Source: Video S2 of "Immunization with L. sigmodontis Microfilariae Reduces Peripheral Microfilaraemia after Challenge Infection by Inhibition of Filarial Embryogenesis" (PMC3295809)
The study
The authors inject BALB/c mice three times under the skin with microfilariae (first-stage larvae, Mf) of the filarial nematode Litomosoides sigmodontis mixed with the adjuvant alum, infect them one week later through mite bites, and follow the parasites and the host's immune responses. Control mice receive alum alone.

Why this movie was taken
To look directly into the uteri of a live female worm. One adult female, freshly isolated from the pleural space of an Mf-alum immunized mouse (about day 70 after infection, according to the text), was placed on a slide and filmed under a microscope. A companion movie shows a worm from an alum-treated control mouse. The authors distinguish four stages in uteri: oocyte, divided egg, pretzel stage and stretched Mf. Single view, apparently transmitted light; no fluorescent marker is mentioned. The arrow is an on-screen pointer, not part of the specimen. No clock or scale bar is visible in the frames supplied; frame interval and magnification are not stated.

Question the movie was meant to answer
What do the contents of the uterus look like in this worm, which stages can be recognised, and does anything inside move?

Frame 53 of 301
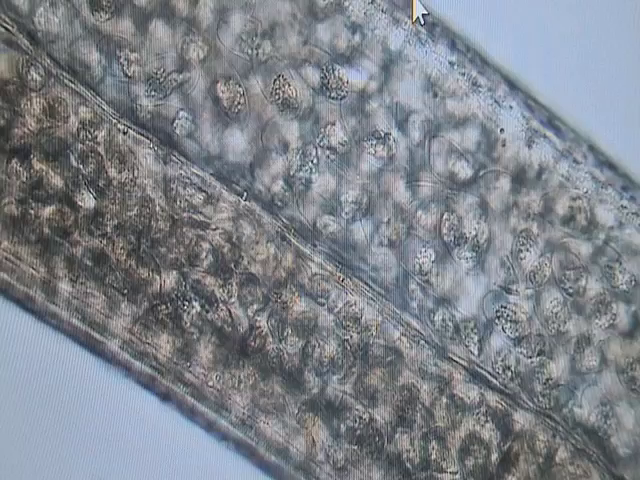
A filarial female is largely a reproductive tube: two long uteri run side by side inside the body wall. Oocytes are fertilised and then cleave, and each embryo folds into a "pretzel" inside its thin egg envelope. It finally stretches out as a microfilaria, still sheathed by that envelope in many filariae, and is moved toward the vulva. A fertile uterus therefore works like a conveyor, with older, motile stages nearer the exit. This experiment asks whether that sequence is completed in a female from a host immunized against microfilariae, the very stage she should be producing.

Here the body wall encloses two packed compartments, most likely the two uterine branches, meeting along a thin fibrous partition. In the clearer one, the uterus holds rounded to oval, coarsely granular masses, several lying loosely inside wider, delicate envelopes. These fit early eggs, or embryos that have stopped developing and shrunk from their envelopes; cell boundaries are too indistinct to decide. The other branch is denser and darker, its contents crowded and poorly resolved, perhaps partly debris. I cannot identify a convincing pretzel or stretched microfilaria, though this is one focal plane in one stretch of uterus. A single frame cannot show whether anything moves.

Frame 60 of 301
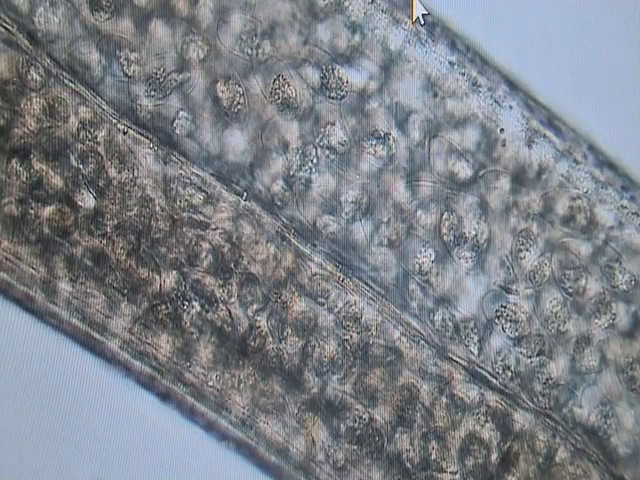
The eggs or embryos are already creeping along the uterus, all in the same direction, by less than a hundredth of an egg length in this interval, too little to see by eye. The partition between the two branches and the body wall stay where they are, so the contents slide inside a resting worm, and neither an obvious uterine squeeze nor body bending is pushing them. None of the embryos turns or flexes, and the empty-looking envelopes neither fill nor collapse.

The lack of independent movement fits the early or arrested stages suggested before. Oocytes and cleaving eggs have no working muscle, whereas in the companion movie of a control worm the late larvae writhe together in a dense, shimmering band. The absence of wriggling cannot separate healthy early eggs from dead embryos, because cleavage is far too slow to see over what is probably a very short time. The quiet body wall may mean only that the worm is resting or held under a coverslip.

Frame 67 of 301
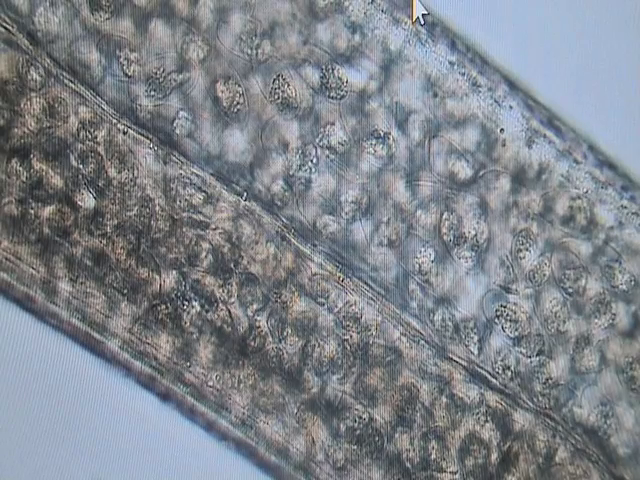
The uterine contents keep creeping along the tube, by about a hundredth of an egg length, while no embryo rolls or flexes and the body wall does not contract. The fine granules in the pale strip between the uterus and the body wall keep their places, so the slow movement belongs to the contents of the uterus and not to fluid pushed along the body cavity or to the whole worm sliding. It does not tell live early eggs from dead ones, because a dead egg would be carried just as well.

Such slow creep still allows a closer look at stage. Near the middle of the clearer branch, two or three granular clumps lie close together, apparently within one rounded outline. They could be the blastomeres of a divided egg, an embryo breaking into fragments, or separate eggs overlapping in depth. Close by, a wide envelope holds only a small, blurred mass, which fits a shrunken embryo better than a growing one, although most of its contents may lie out of focus. I still see no folded pretzel or stretched microfilaria.

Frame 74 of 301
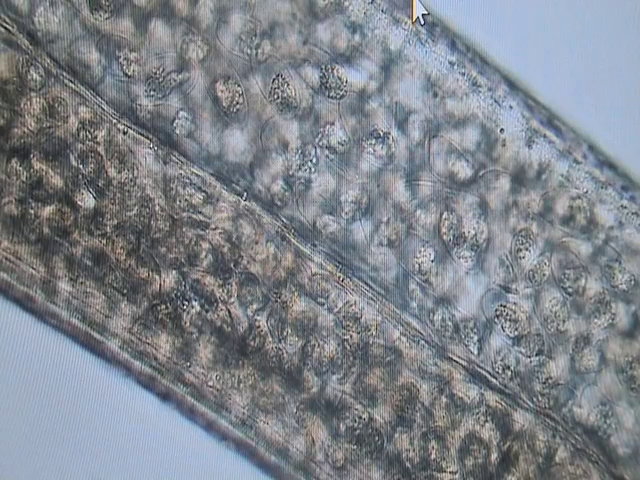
The eggs and embryos go on creeping together along the uterus by about a hundredth of an egg length, with the partition and body wall at rest. No embryo moves on its own, not even with a brief twitch that returns to its starting point. The clustered clumps in the clearer branch show no division or break-up, so whether they are blastomeres, fragments or overlapping eggs stays open.

The lack of independent movement helps with one possible confusion. Several thin curved lines run between the granular masses and could be mistaken for slender larvae. They hold their curvature, and some continue into wide, rounded outlines, so they are more likely the edges or folds of egg envelopes than live stretched microfilariae. A dead or resting larva would also keep its shape, but I see no body with the thickness and internal nuclei expected of one. This stretch therefore still gives no evidence of motile late-stage offspring.

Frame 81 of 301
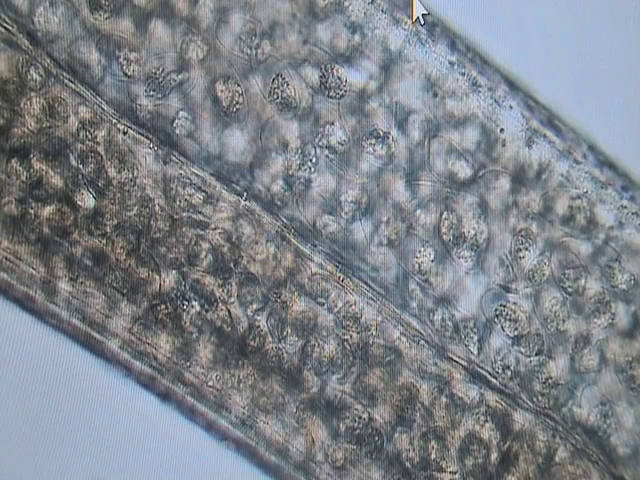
The contents of both branches continue their slow shared creep while the partition and body wall stay at rest, and no embryo moves by itself. The record without larval movement is now longer, but it still covers only this stretch and focal plane.

The slow drift leaves the shapes easy to compare, and they show a mixture. Compact, granular masses that nearly fill their envelopes lie beside wide envelopes that look almost empty. Embryos enter the uterus in sequence, so neighbours might be expected to match, and such a mix would fit some embryos failing while others persist. It does not point to immunization by itself: in unimmunized BALB/c mice at a similar time, the uteri of *L. sigmodontis* females near the exit also held aborted embryos mixed with microfilariae (PMC12270307). What would be unusual here is aborted embryos without larvae, and a single stretch cannot establish that. The further caution is depth, since some pale or empty envelopes may simply hold embryos outside the plane of focus.

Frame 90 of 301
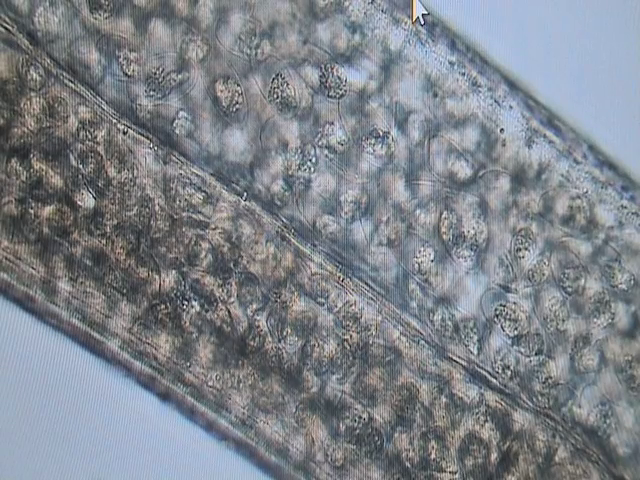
The slow creep continues in both uterine branches, in the same direction, while the apposed walls between them stay in place. The darker branch deserves separate mention, because its crowded contents are too poorly resolved to stage by shape. Motion would still betray live stretched microfilariae there: in the companion control movie, coiling larvae make a dense mass shimmer even where no single larva can be traced. Here the darker mass only glides as a whole and its texture is carried along unchanged, so it is unlikely to be packed with active larvae at this depth, although immobile embryos, dead larvae or debris would look the same.

Both visible stretches therefore lack motile offspring. That fits embryogenesis stopping before the muscular larval stage, but it would also fit a stretch far from the exit, since in *Brugia malayi* the distal uterus normally holds only eggs and early embryos (PMC4095040). The view alone cannot say how far this stretch lies from the vulva, or whether host immunity is responsible.

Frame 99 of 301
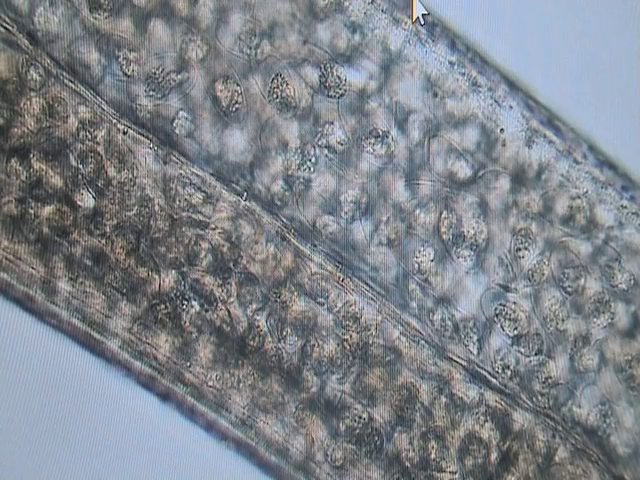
The eggs and embryos advance together by about another hundredth of an egg length, and none turns or flexes; the uterine and body walls do not contract.

The close view adds one point about the granular masses. Their coarse granules, probably yolk or other stored material, keep the same pattern within each mass as it is carried along, including the clustered clumps in the clearer branch. Small granules released into fluid by a burst cell would be expected to jitter by Brownian motion. The fixed pattern therefore suggests that the granules are still held in a gel-like cytoplasm or a compacted remnant, rather than floating free inside the envelope. This does not separate a live early egg from an embryo that died and condensed, and jitter of the finest granules would be lost in this recording, apparently made from a screen. The evidence still points to early or arrested contents without movement of their own in this stretch.

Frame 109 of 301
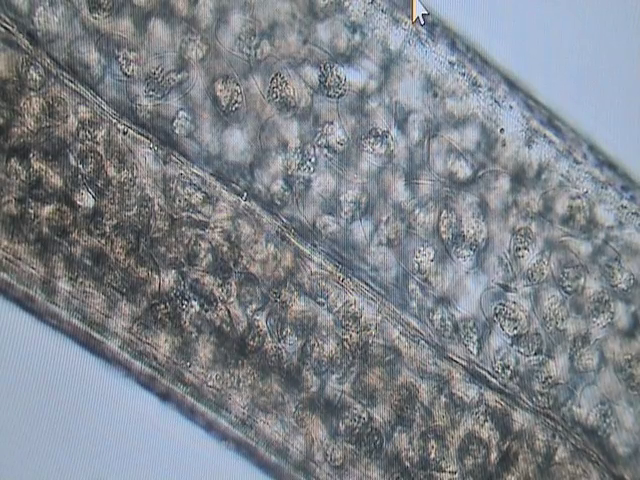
The uterine contents keep creeping as a group past a still partition and body wall, and no egg or embryo turns or flexes. The movement is not uniform across the clearer branch: material near its middle advances more than material close to either wall, as expected when soft contents are slowly driven through a tube whose wall holds still.

One egg in the clearer branch shows its layout well. Its coarsely granular mass lies against one side of a rounded envelope, leaving a clear space on the other, and egg and envelope are carried along together without obvious rotation. The envelope keeps its smooth curve, so it has probably not collapsed, although the view cannot show whether it still works as a barrier. Some clear space can also surround a healthy embryo, so a gap alone does not prove shrinkage. The wide, nearly empty envelopes remain the stronger, though still ambiguous, hint of degeneration. I still see no pretzel or stretched microfilaria, and no larval movement in this stretch.

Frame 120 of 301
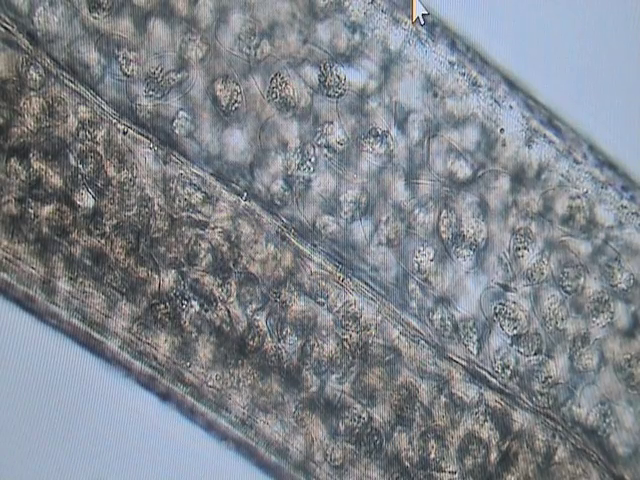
The eggs and embryos still move only as a slow, shared drift along the uterus, and neither the uterine wall nor the body wall contracts.

The lack of twitching also bears on the pretzel stage. In the free-living nematode *C. elegans*, muscle activity begins when the embryo is not quite twice its starting length, before it is fully folded, and the embryo then bends and rotates inside its shell, contracting about every 40 seconds (PMC11189629). If filarial embryos follow a similar order, live pretzels should also show occasional movement, but a record of unknown and perhaps short duration could fall between two contractions. None of the resolved masses flexes or rolls here, and none shows a folded body, so shape and lack of movement both fit stages before muscle function, or dead embryos. A worm chilled or weakened by isolation could also have quiet embryos, so quietness alone does not prove arrest.

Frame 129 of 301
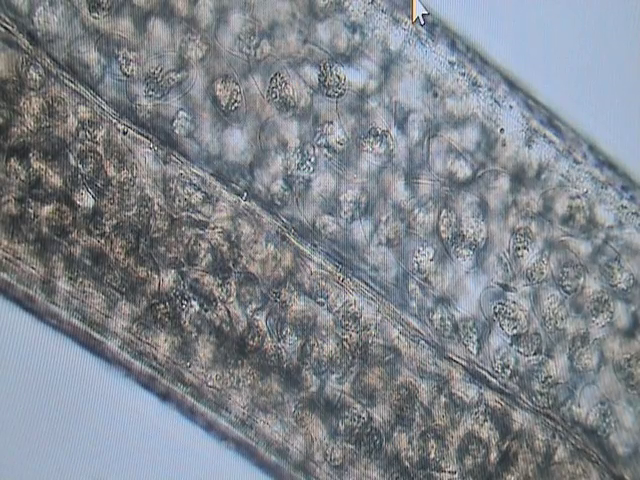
The eggs, clumps and empty-looking envelopes of both branches creep on in the same direction, with the walls at rest and no embryo moving on its own.

The two compartments still differ consistently, the clearer one holding separate masses with pale space around many of them, the other dense and dark, its contents advancing somewhat less. This need not mean that one uterus is healthier. Filarial uteri are long and run alongside each other, sometimes looping, so adjacent stretches can come from different distances along the tube and carry contents of different age. The shared direction fits two tubes leading toward the same exit, or one pressure acting on both, but the head end is not in view and I cannot say whether the vulva lies that way. The darker stretch could hold more tightly packed eggs, more degenerating material, or simply lie outside the plane of focus. In neither do I see a folded pretzel, a stretched microfilaria or larval movement, so the reading of early or arrested contents stands, limited to this view.

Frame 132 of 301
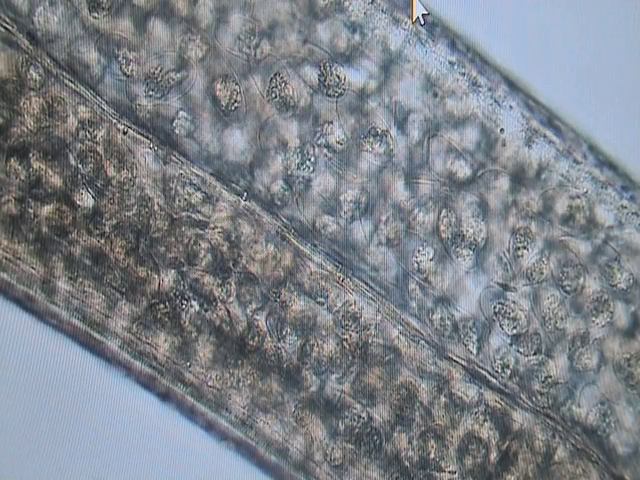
Over this very short interval the uterine contents barely advance, and no egg, embryo or dense material in the darker branch changes shape.

The body wall beside the darker branch shows fine lines running lengthwise just beneath the worm's surface. They are probably part of the body-wall muscle layer, which in nematodes consists of longitudinal cells only, although folds in the cuticle or the underlying hypodermis could look similar. These lines neither shorten nor buckle, and the worm's edge stays straight, so the mother is not bending here and her body-wall muscles are not visibly driving the slow creep seen in the longer intervals. With no maternal movement to jostle the uterus, even a weak wriggle from a larva in focus should stand out, and none does. The quiet wall could reflect rest, confinement on the slide or a weakened worm, so it says nothing firm about her health or the cause of the apparent arrest.

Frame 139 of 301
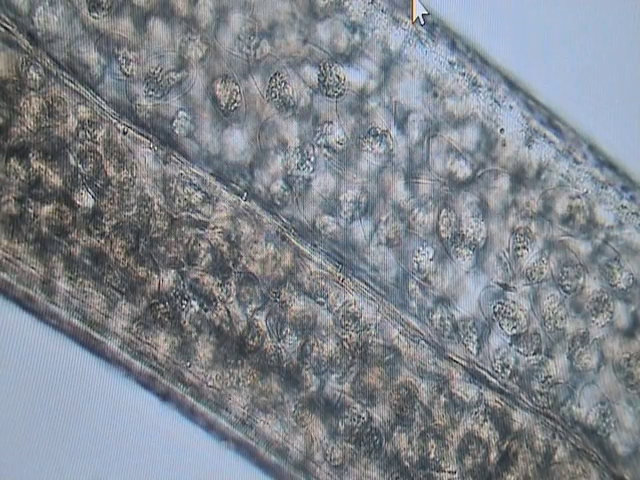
The contents continue to creep slowly along the uterus as a group, while the uterine and body walls hold still and no embryo flexes or turns.

The envelopes give a clue to stage that does not depend on motion. In sheathed filariae, the flexible egg envelope is drawn out by the elongating larva and becomes its sheath, so long, narrow envelopes would point to late stages even if the larvae were dead or resting. Here the envelopes that can be followed, including the wide one near the body wall with only a small pale mass in focus, are rounded or oval. A few short, straight lines nearby do not join into a sheath and are probably envelope folds. The resolved embryos therefore show no sign of having stretched, which fits early or arrested contents in this stretch, though not why they stopped, if they did.

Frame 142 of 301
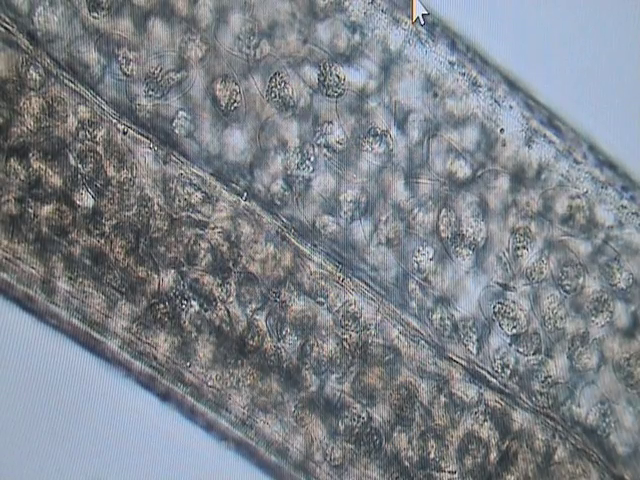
This interval is too short for the slow creep to carry the eggs or embryos noticeably, and both walls hold their places, so it adds almost nothing to the case against motile larvae.

The darker branch does show one feature not yet described. A small group of bright, refractile granules lies among its crowded contents, without a clear egg outline around it. They could be lipid or yolk droplets left by a disintegrating embryo, which would fit degeneration in this stretch, or the stored granules of an intact egg whose edge is out of focus. They keep the same arrangement and share the drift of the material around them, so they are probably held in dense material rather than floating in fluid, although a few frames are too short to be sure. No pretzel or stretched microfilaria is recognisable around them.

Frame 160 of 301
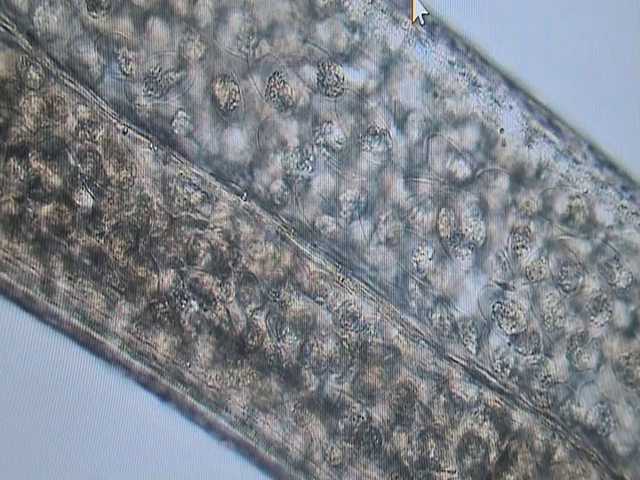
The eggs and embryos creep on together, advancing about two to three hundredths of an egg length in this longer interval, while the partition and body wall stay in place. Intermittent twitching by a late embryo would have had a longer chance to show here than in the previous interval, and none appears.

The cluster in the clearer branch bears again on stage. Its parts are unequal: a narrow oval granular clump lies beside a broader, paler mass, and a smaller granular clump sits at their base. As the contents drift, the two upper masses advance about twice as far as the small clump. Blastomeres held in one egg should travel together, so this slipping favours separate eggs, or loose fragments, lying at different depths over a single divided egg. It is a small difference, and an embryo slowly turning as it is carried could mimic it. No pretzel or stretched microfilaria is recognisable.

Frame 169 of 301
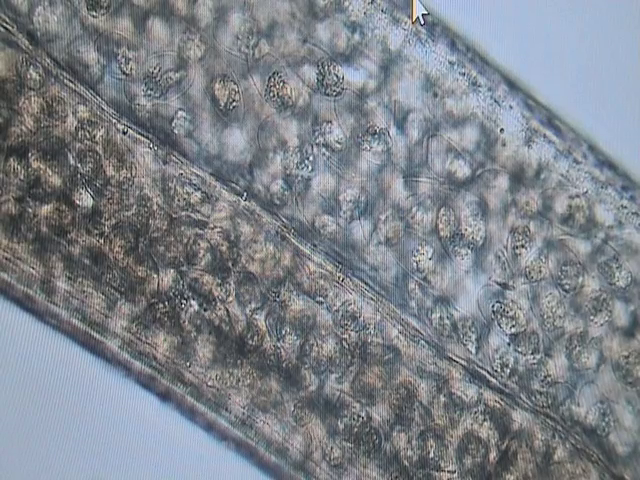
The eggs, clumps and envelopes move forward by about a hundredth of an egg length in the same shared creep, with no larval movement and no contraction of the uterine or body wall.

The fullness of the uterus helps locate where reproduction might be failing. Both branches are packed and together fill most of the body's width, so the ovaries have evidently supplied many oocytes, and any block probably lies after that supply. The envelopes narrow this only a little. In *C. elegans*, fertilisation starts the making of the true eggshell, but a thin post-ovulatory covering may also surround unfertilised oocytes (PMC5603424). If *Litomosoides* is similar, the smooth, rounded envelopes standing well clear of several granular masses favour eggs that were fertilised and then stopped, or are still early, without proving it. Masses without a visible envelope could be unfertilised oocytes, or eggs whose envelopes lie out of focus. I still recognise no pretzel or stretched microfilaria.

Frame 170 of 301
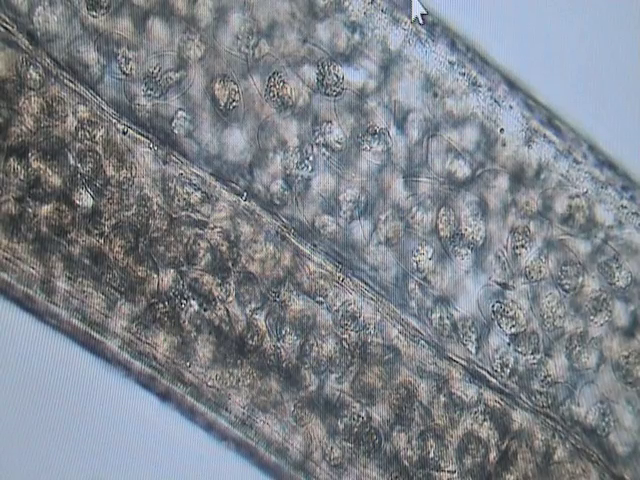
The uterus and its contents did not visibly change. The interval is a single frame, too short for cleavage, for the slow creep of the contents and probably for a slow larval twitch, so it adds almost nothing on movement.

The cluster in the clearer branch offers one further clue to stage. Early cleavage divides an egg's existing volume among more cells, so a newly divided egg should be about as large as an undivided one. Here the narrow oval clump, the broader paler mass and the small granular clump at their base together span clearly more than most neighbouring granular masses. With the unequal drift of these parts noted earlier, this leans toward two or three eggs overlapping in depth rather than one divided egg. It is not decisive: an embryo that has grown would also be large, and the neighbours may have shrunk. Neither reading gives a pretzel or stretched microfilaria.

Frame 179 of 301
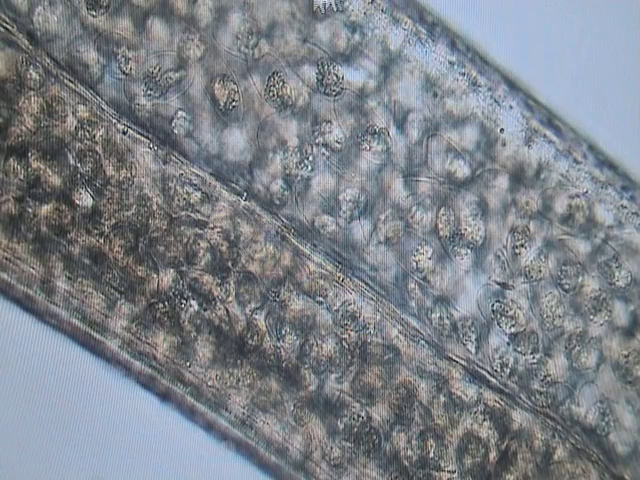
The eggs and embryos continue their shared slow creep, and neither the uterine wall nor the body wall contracts; no embryo moves by itself.

The view does refine the case for arrest. In the clearer branch, several compact granular eggs sit in close-fitting envelopes, while a few other envelopes are roughly twice as wide and hold only a small mass or loose granular material. Shrinkage of an embryo alone would leave an envelope of the original size, so these envelopes have probably expanded too. If the envelope stretches as the embryo inside it grows, as the later drawing-out of a flexible sheath suggests, some embryos may have developed beyond the first divisions before degenerating. Alternatively, damaged envelopes may have taken up water and swollen, or two outlines may overlap in depth. No pretzel or stretched microfilaria is recognisable, so how far any of these embryos developed remains open.

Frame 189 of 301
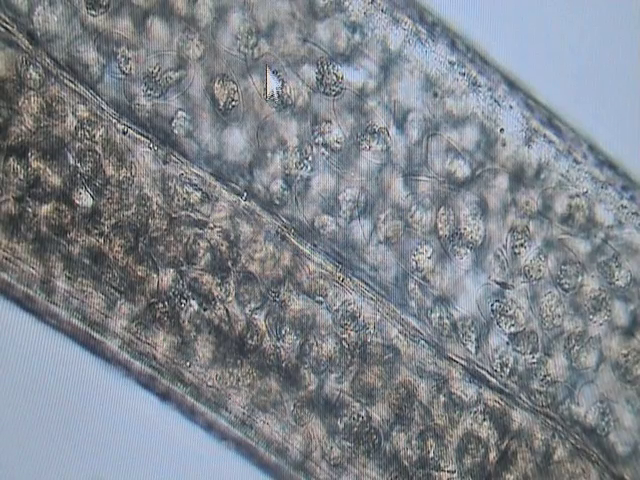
The contents advance by about another hundredth of an egg length along the resting uterus, and no embryo moves on its own. The on-screen pointer enters and passes over one of three compact granular masses lying close together in the clearer branch.

These three masses are similar in size and texture, as eggs that entered the uterus in sequence would be, so they temper the earlier emphasis on a mixture of stages. Their surface is a mosaic of small bright spots with dark borders. That could be coarse yolk in an undivided egg, many small cells of a cleaving embryo, or a condensed dead embryo, and without visible nuclei I cannot choose. None shows the folded body of a pretzel or the slender form of a microfilaria, so these masses still fit an early or arrested stage.

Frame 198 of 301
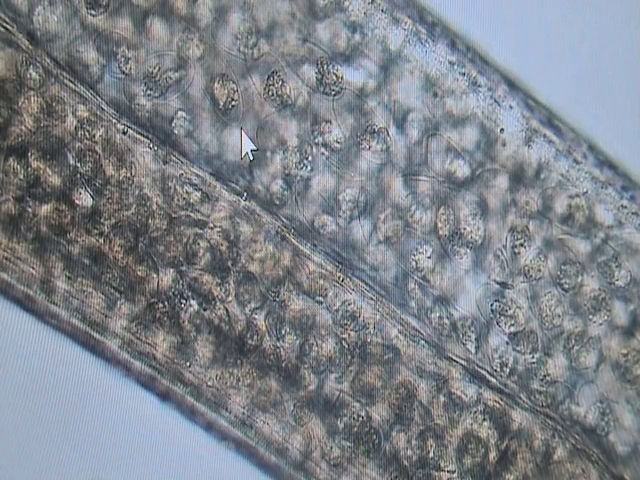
The eggs, their envelopes and the darker contents keep creeping together past a still partition, with no larval movement or contraction. The pointer moves on from the granular masses toward the partition.

Its departure uncovers the middle of the three compact masses in the clearer branch. This mass is a single, slightly tapered oval, coarsely granular throughout, with no deep notch or cleft in its outline. An embryo of two or four large cells would usually show furrows where the cells meet, so this one is more likely an undivided egg, a later embryo of many small cells, or a condensed dead remnant. It shows no fold that would make it a pretzel, and the passive drift cannot tell whether it is alive.

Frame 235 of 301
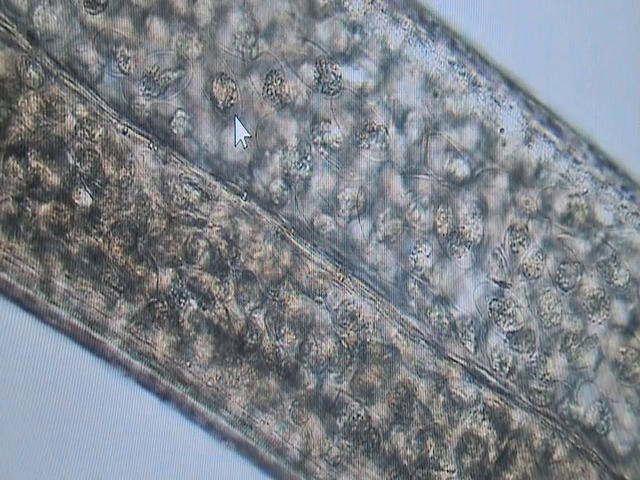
The creep of the uterine contents becomes plain over this interval, the longest compared so far: eggs near the middle of the clearer branch advance about one twenty-fifth of an egg length, the darker branch's contents follow somewhat less, and the partition and body wall do not move. In both branches the contents move most along the centre and hardly at all beside the walls, which fits soft material being slowly driven through resting tubes. No wave of contraction is visible, so weak transport by the uterus, pressure from the slide, or leakage further along are all possible. No larva twitches and returns to rest, which makes active late-stage larvae in the focused part less likely, but live early eggs and dead embryos would be carried alike.

The pointer lingers just below one of the three compact masses, so it may be marking that egg. A fine curved line runs along one side of this egg, with a narrow clear space between. If the line is its envelope, this is more likely a fertilised egg or arrested embryo than a bare oocyte, although an overlapping envelope or a covering around an unfertilised oocyte could look the same. It shows no pretzel fold.

